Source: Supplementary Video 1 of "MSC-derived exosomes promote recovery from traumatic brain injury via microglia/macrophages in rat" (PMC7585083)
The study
The authors collect exosomes (small extracellular vesicles) from human adipose mesenchymal stem cells, inject them into a brain ventricle of rats after a weight-drop head injury, and follow recovery, inflammation and where the exosomes go. They also test the exosomes on cultured rat brain cells.

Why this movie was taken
It belongs to a set of five videos on exosome uptake in culture. Primary cortical neurons from adult male Sprague-Dawley rats were cultured for 14-20 days until glial cells appeared, giving a mixed culture of neurons, astrocytes, microglia/macrophages and oligodendrocytes. Exosomes labelled with the red membrane dye CM-DiI were added and imaged for 24 h on a Cytation 5 reader. Grey is the transmitted-light image; red is taken to be DiI. Single panel; the printed clock runs from 0:00:00 to 23:00:00 (hours). Scale bar 300 µm. The caption does not say which cell type, or whether the whole mixed culture, is shown.

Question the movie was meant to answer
How does the DiI signal change over time, and where is it relative to the cells?

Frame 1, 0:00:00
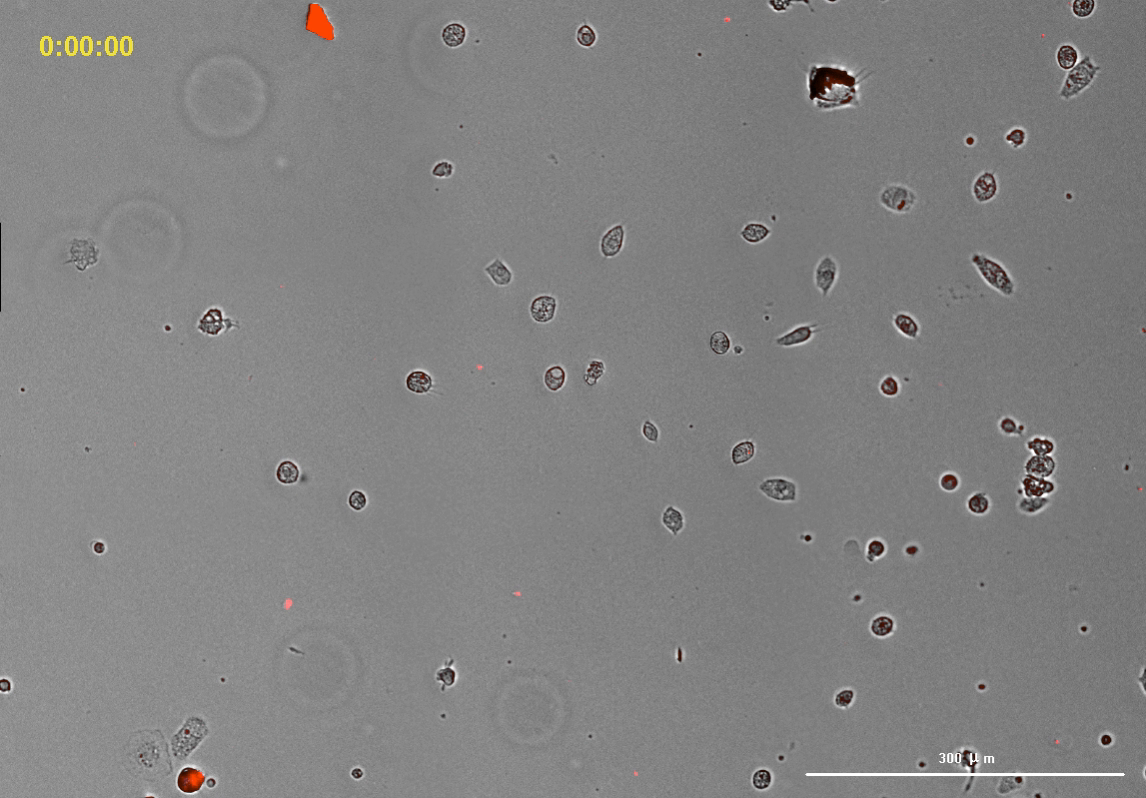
This is a sparse primary culture from adult rat cortex, given exosomes from human adipose stem cells. Exosomes are membrane vesicles roughly 30-150 nm across. In other systems, cells take them up mainly by endocytosis, macropinocytosis or phagocytosis and pass them to endosomes and lysosomes, and a smaller share may fuse with the cell membrane. Microglia and macrophages are usually the most avid takers. CM-DiI sits in the vesicle membrane, so the movie tests whether dye gathers in cells over a day; it reports the lipid label, not delivered cargo.

At the first time point the cells are mostly isolated, rounded or short spindles about 15-50 µm long. A few have short processes, but none forms a neurite network, so the culture looks weakly spread, and shape alone cannot identify neurons or glia. Several small, dense bodies and blebbed clusters are probably dying cells or fragments.

Most cells carry little clear DiI. One oval cell holds a compact internal patch, and some dark cells have a faint tint that may be early uptake, autofluorescence or an overlay effect on dark pixels. Free specks must be aggregates or dye particles, since single exosomes are unresolvable, and the brightest angular piece is probably debris or dye crystal. This is the baseline for judging later gain.

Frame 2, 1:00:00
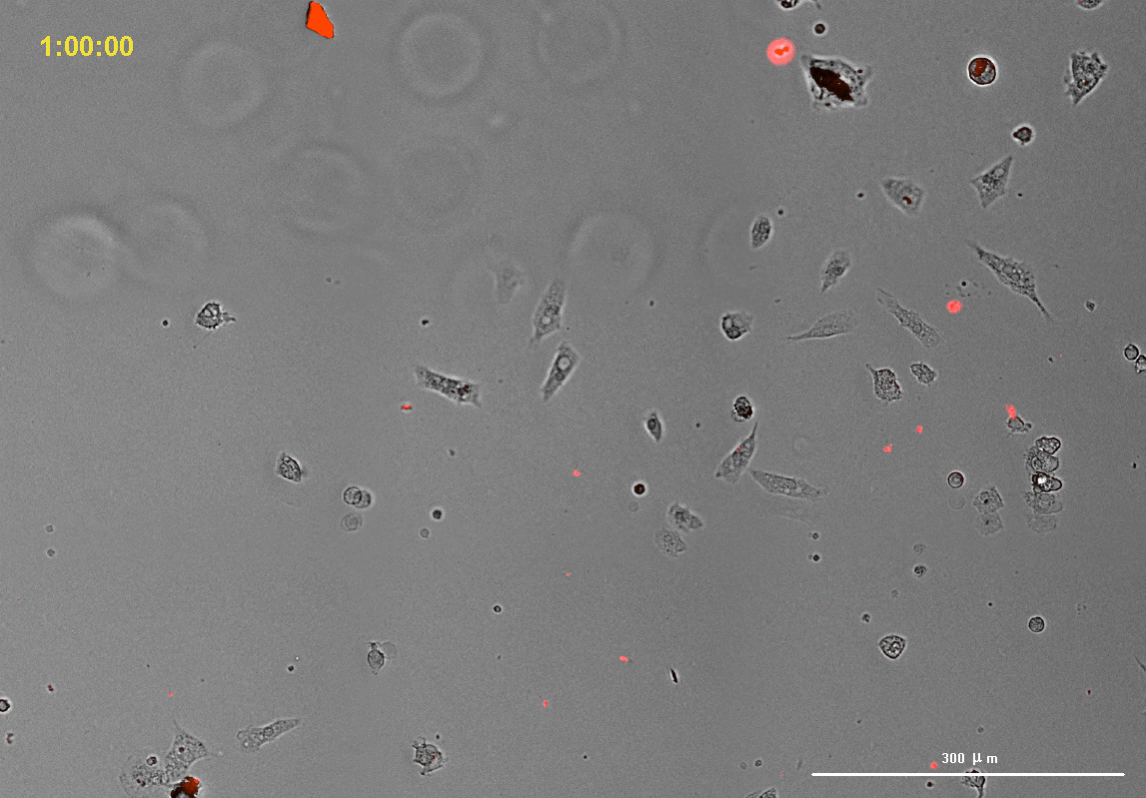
The cells are attaching more firmly and spreading, while DiI uptake is still slight. Many rounded cells have flattened into spindles or polygons with pointed ends and visible granules. One elongated cell has roughly doubled in length to about 100 µm, with a tapering tail. Such fast spreading probably reflects integrin adhesion and actin-driven protrusion, perhaps recovery from recent plating or handling. It does not show an exosome effect without an untreated control, and these shapes still do not identify neurons or glia.

DiI is brightest in extracellular clumps, now more conspicuous, which probably drifted or settled into view; defocus may enlarge the rounder ones. One clump touches a small cell, which could be contact before uptake. A spindle cell that held one speck now shows a few small puncta, consistent with endosomes or surface-bound clumps. The oval cell's compact patch persists as it spreads. The faint tint has faded from many cells as they flattened, so it was probably mostly an overlay effect on dark pixels, not early uptake.

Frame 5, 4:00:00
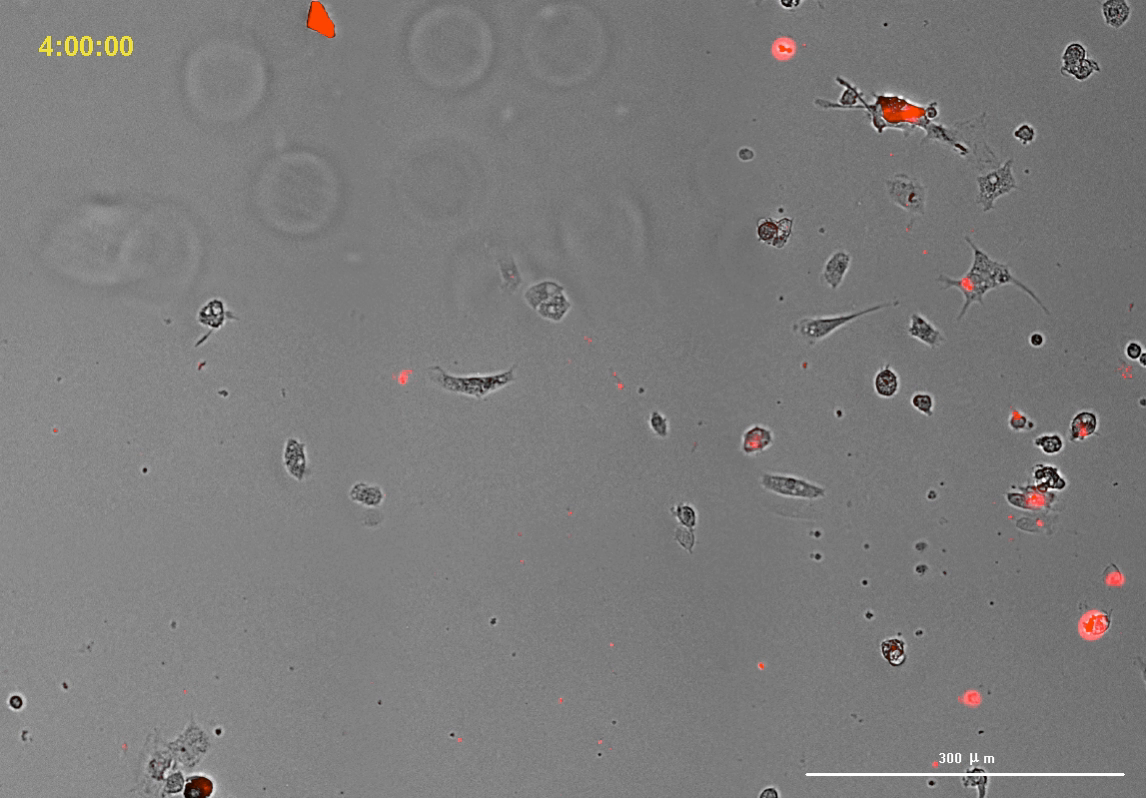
The cells are now gathering DiI, unevenly and probably largely from clumps. The spindle cell that held a few puncta builds up a larger internal patch by 3 h, then rounds up with the patch retained, consistent with endocytosed label collecting in late endosomes or lysosomes. An elongated cell becomes stellate and extends toward a nearly stationary clump, which touches its edge at 3 h and overlaps its body at 4 h. This suggests capture, probably phagocytic, though a clump lying on or beneath the cell would look the same. Several neighbours carry little label.

The large cell with a dark inclusion crawls roughly 60 µm with it, so the inclusion is internal or firmly attached. Its abrupt brightening at 4 h may be partly overlay, not new uptake.

The earlier spreading was not a lasting trend: several cells have retracted or rounded, from motility, division or stress. Heavily labelled round bodies also come and go, so total DiI signal would overstate uptake.

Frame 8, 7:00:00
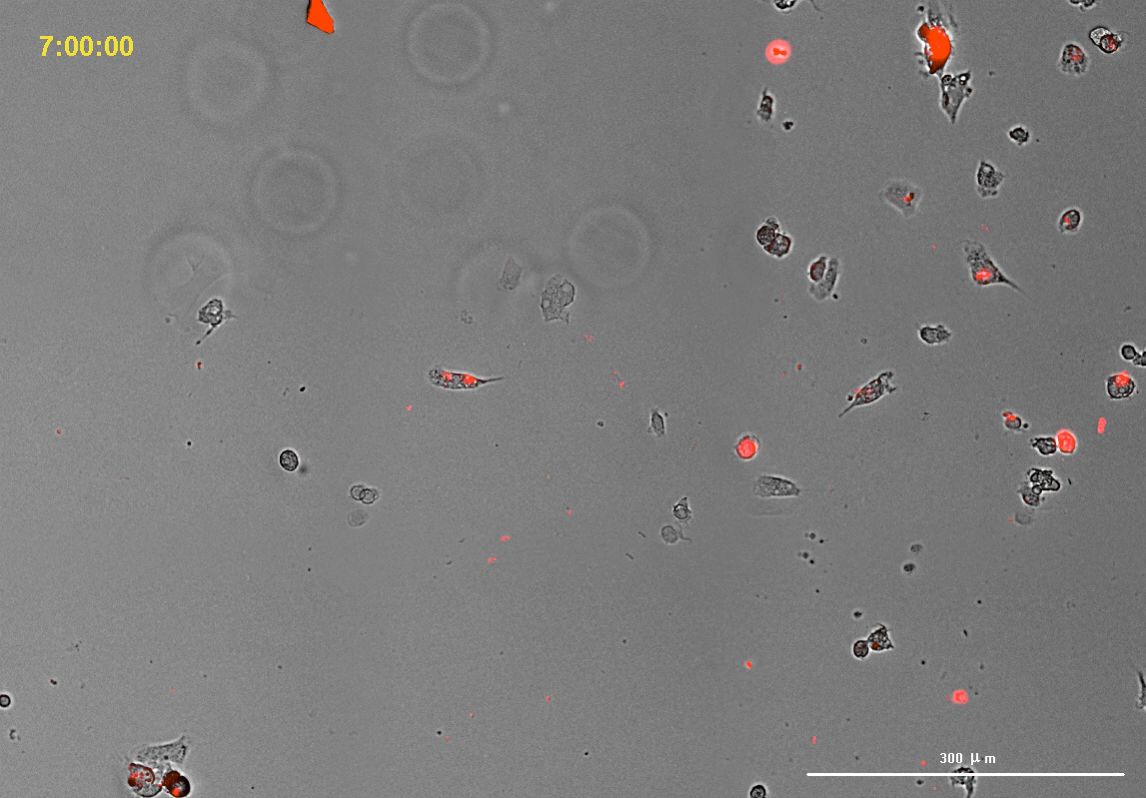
Cells are now capturing DiI-bearing clumps and breaking up or dispersing the label inside. The clearest case is the isolated spindle cell: it was unlabelled beside a free clump at 4 h, overlapped a labelled patch at one end at 5 h, and held separate patches along its body by 6 h, with the clump gone from outside. That sequence favours phagocytosis or macropinocytosis followed by endosomal sorting. The former stellate cell retracts into a tapered shape and shifts with its patch, making a clump merely lying beneath it less likely. A rounded cell gains a clump at its edge at 5 h and a central patch at 6 h; the spindle with scattered puncta at 7 h is probably the same cell.

Uptake remains selective: the smooth oval cell nearby stays nearly unlabelled. One unlabelled round cell looks like a doublet at 7 h, but it sits where image tiles join and is also repeated faintly about 25 µm away, so it is one cell imaged more than once and not a division. Even convincing internalisation of clumps does not establish uptake of single exosomes, since dye aggregates would look alike.

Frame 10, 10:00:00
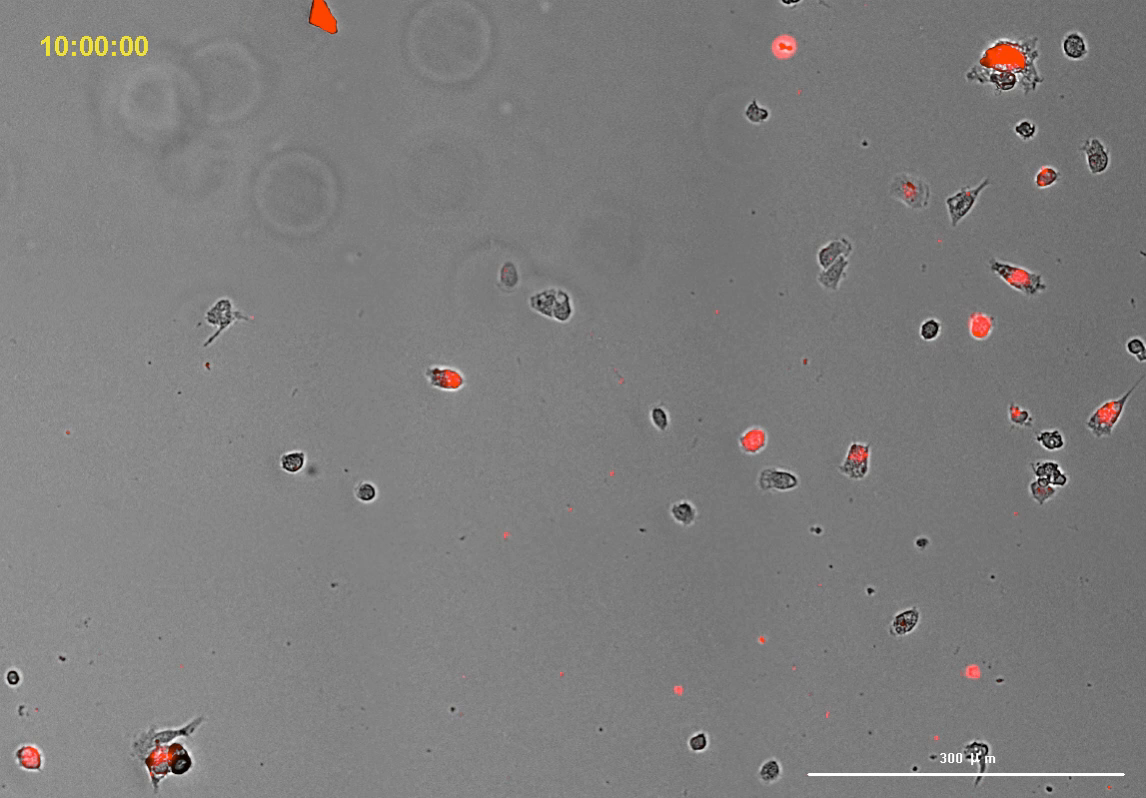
The cells that took up DiI are now holding it and gathering it into larger internal deposits. In the isolated spindle cell, the separate patches become one patch at one end as the cell shortens from about 67 to 44 µm between 8 and 10 h. Motor-driven transport and fusion of endosomes and lysosomes near the nucleus would do this, although shortening alone would also crowd the label together. Its labelled area also grows by roughly 60% over those two hours, so it may have captured more, or simply brought more label into view as it rounded up. The tapered cell reshapes but keeps its central patch, and the large cell moves roughly another 65 µm with its inclusion, so both loads are internal or firmly held.

Uptake still divides the population: the smooth oval cell and several neighbours remain nearly clear. A round, tinted cell that lay against a flat neighbour at 7 h flattens beside it by 8 h and loses most of its tint, again suggesting that faint tint on dense cells is overlay.

The bright round bodies may be labelled dying cells or aggregates; some shift or disappear, so they appear loosely attached.

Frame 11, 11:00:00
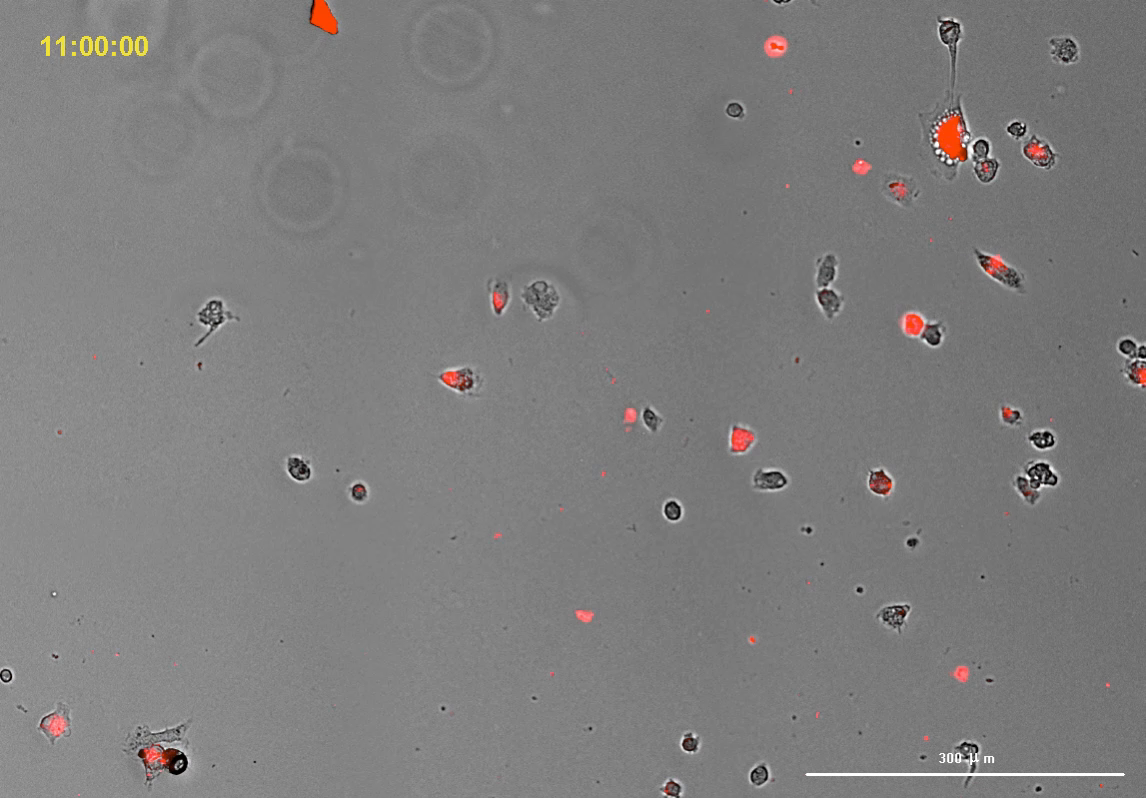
The labelled cells remain motile and carry their DiI with them, which favours stable intracellular storage. The large cell travels roughly another 80 µm with its inclusion. As it flattens, many bright, rounded bodies appear around the load; these could be lipid droplets or digestive vacuoles, as in foamy macrophages, but the cell's identity is unproven. A thin strand joins it to a rounded cell, either a retraction tail or contact with a neighbour.

Two heavily labelled round bodies become angular or stellate, probably living cells re-spreading, so the earlier suggestion of dying cells or aggregates does not fit them all. The isolated spindle cell lengthens little, its patch now at the opposite end.

New uptake is hard to judge. A faintly tinted cell now shows a distinct patch at one end, but it lies at the edge of a part of the field that has been out of focus since 1 h, and only its labelled end looks sharp. The label may therefore have been there already and only now come into view. The smooth oval cell stays clear. Another labelled round body now touches an unlabelled cell, without visible dye transfer.

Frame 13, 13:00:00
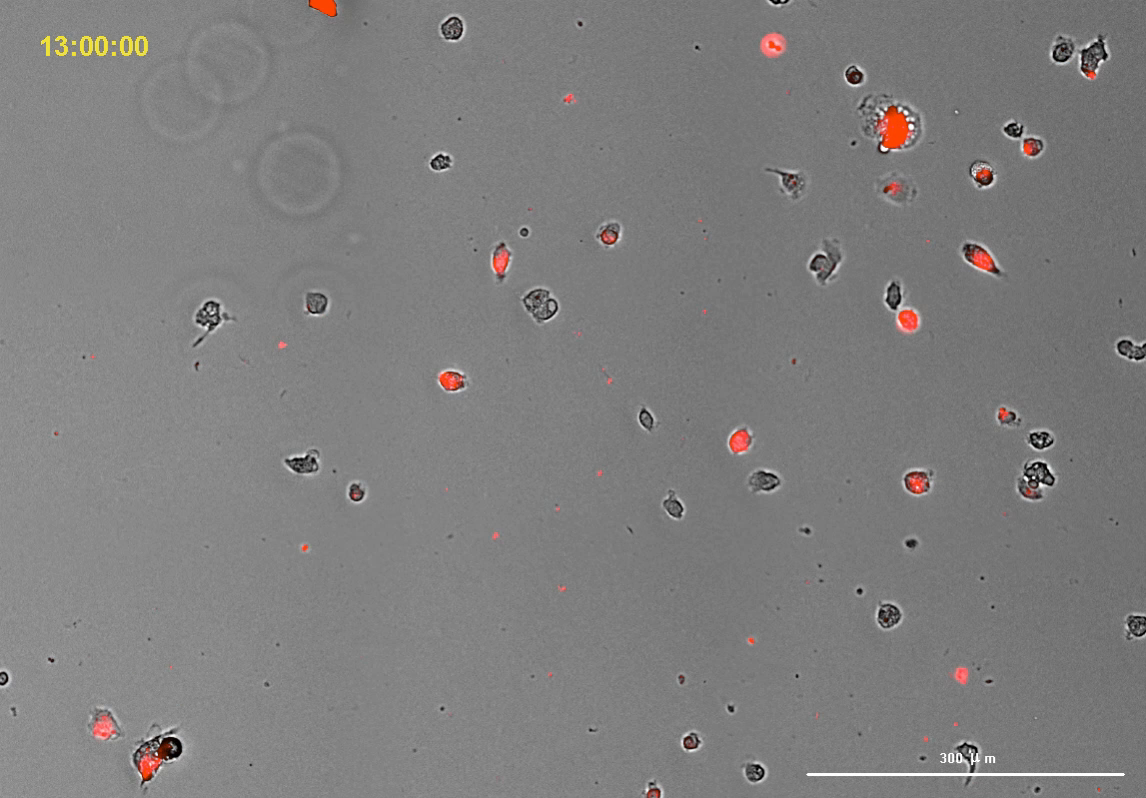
The cells are rearranging the DiI they hold rather than steadily gaining more. The large cell drops its strand by 12 h, spreads to one side with its inclusion at the opposite edge, then travels roughly 60 µm and rounds up by 13 h, still carrying the inclusion and its bright vesicles. The stellate labelled cell also crawls about 45 µm with its signal, supporting the view that it is alive.

A small rounded cell that was beside the large one now appears to hold a distinct patch and bright vesicles. It may have taken up label there, perhaps shed material, but hourly frames leave its identity uncertain. Contact alone is not enough: an unlabelled cell creeps around a labelled round body for two hours and stays clear. Another stays clear although the clump beside it vanishes, so clump loss is not proof of uptake. The smooth oval cell also remains nearly clear.

Several cells, at least one labelled, become visible where part of the field has come back into focus, some of them near places occupied at 0 h. They were probably there throughout and took up their label unseen, at an unknown time. A few others seem to crawl in at the edges. Total DiI signal therefore cannot measure uptake.

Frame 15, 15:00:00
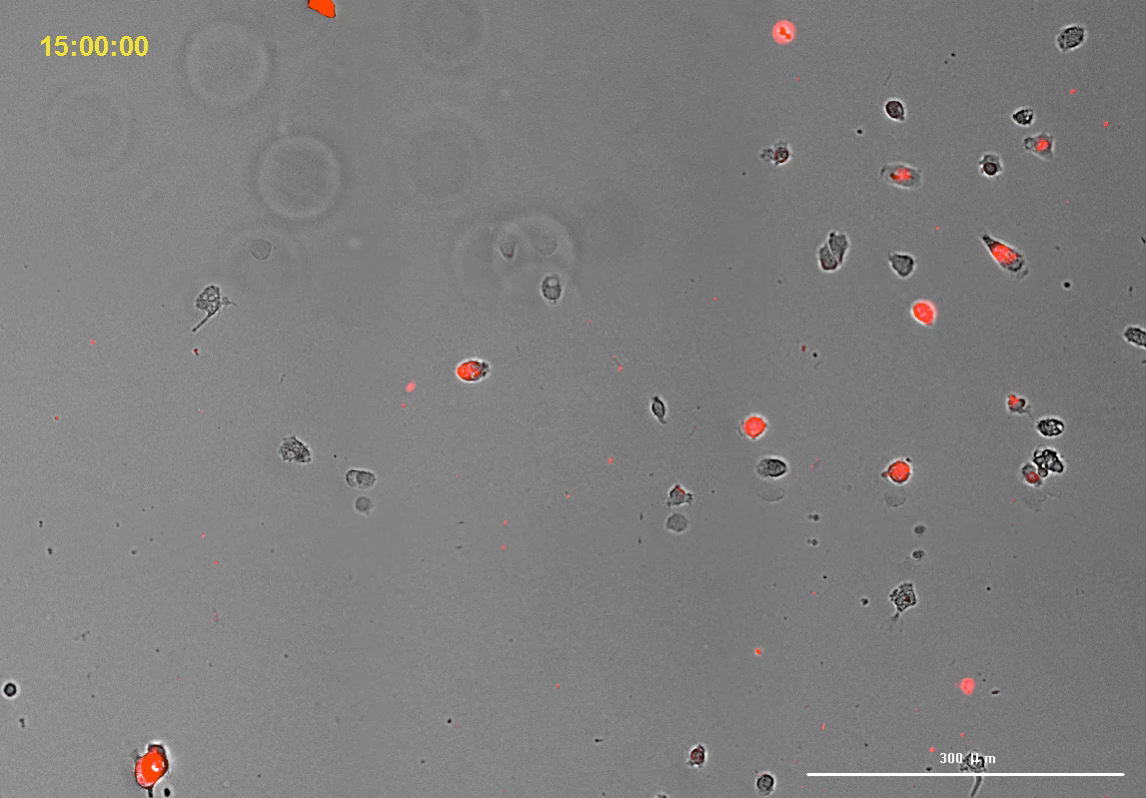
The cells are moving and repolarising while most retain their DiI, consistent with long-lived storage in endosomes or lysosomes. The tapered cell rounds at 14 h, then re-forms its narrow end on the opposite side, probably reversing its front and rear as label stays central. Another labelled cell's speckled signal becomes one compact patch, consistent with vesicle clustering.

Contact still does not transfer visible label: the unlabelled cell flattens against the labelled round cell, then separates and stays clear. In the lower-left group, a labelled cell meets its labelled neighbour at 14 h. At 15 h one labelled body remains, apparently overlapped by the dark, refractile sphere that has long sat in this group; engulfment, overlap or departure of the second labelled cell are all possible.

The small cell credited with uptake at 13 h has lost its patch by 14 h, so that uptake now looks doubtful. The large cell has left view by 15 h, by crawling or detaching. Several upper-left cells fade or vanish together amid out-of-focus rings, so their lost signal cannot be read as DiI release.

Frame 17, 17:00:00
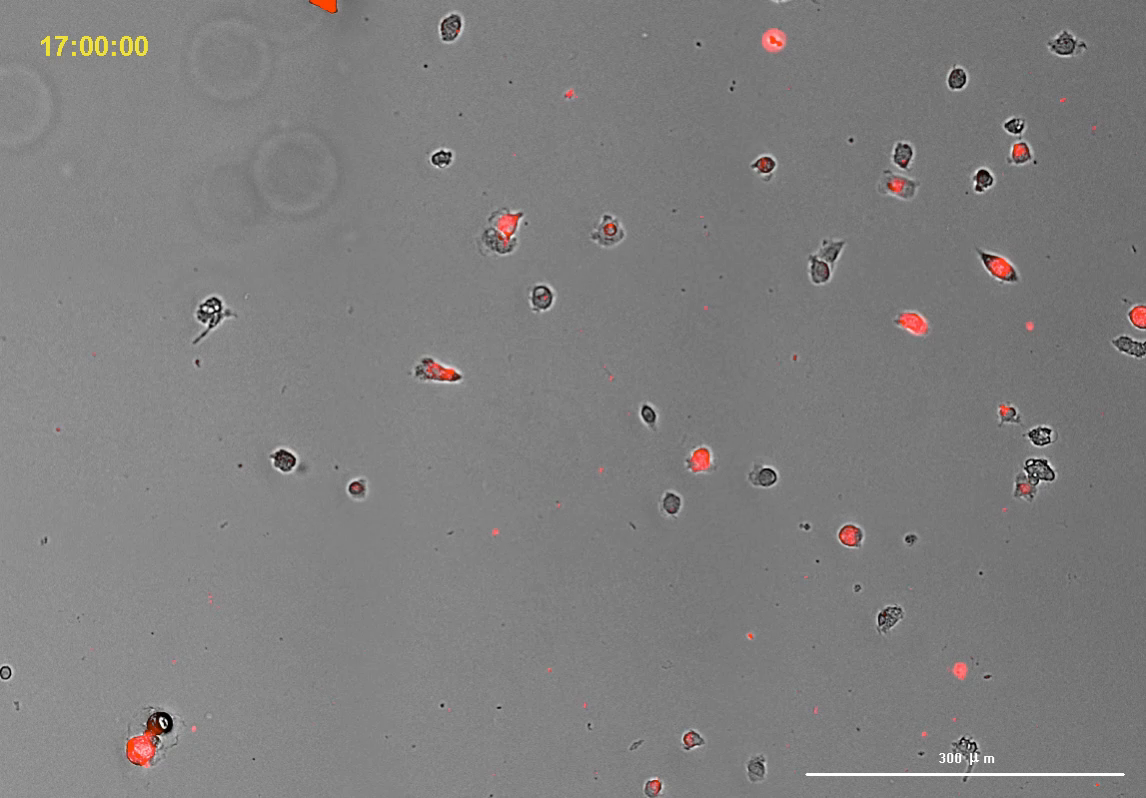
The cells keep moving and changing shape while holding their DiI, so the signal behaves like stored label, probably in endosomes or lysosomes, with little new uptake. The isolated spindle cell, rounded at 15 h, lengthens again and crawls about 30 µm with patches along its body. The tapered cell becomes a bipolar spindle around its central load. A labelled round cell travels roughly 75 µm, mostly in the first hour. Extra label beside it at 16 h is gone by 17 h, but may be a stitching duplicate, so it is weak evidence for capture.

An unlabelled cell appears to crawl about 100 µm past a labelled one and carries a small spot at its edge from 16 h: surface pickup or early uptake, perhaps.

In the lower-left group, the dark, refractile sphere now lies beside a single labelled body, with thin unlabelled cytoplasm spread around them. The sphere was already there before the two labelled cells met, so it is not the missing labelled neighbour, whose fate stays open. Labelled cells reappear at upper left as focus returns, confirming that loss of signal there did not show DiI release.

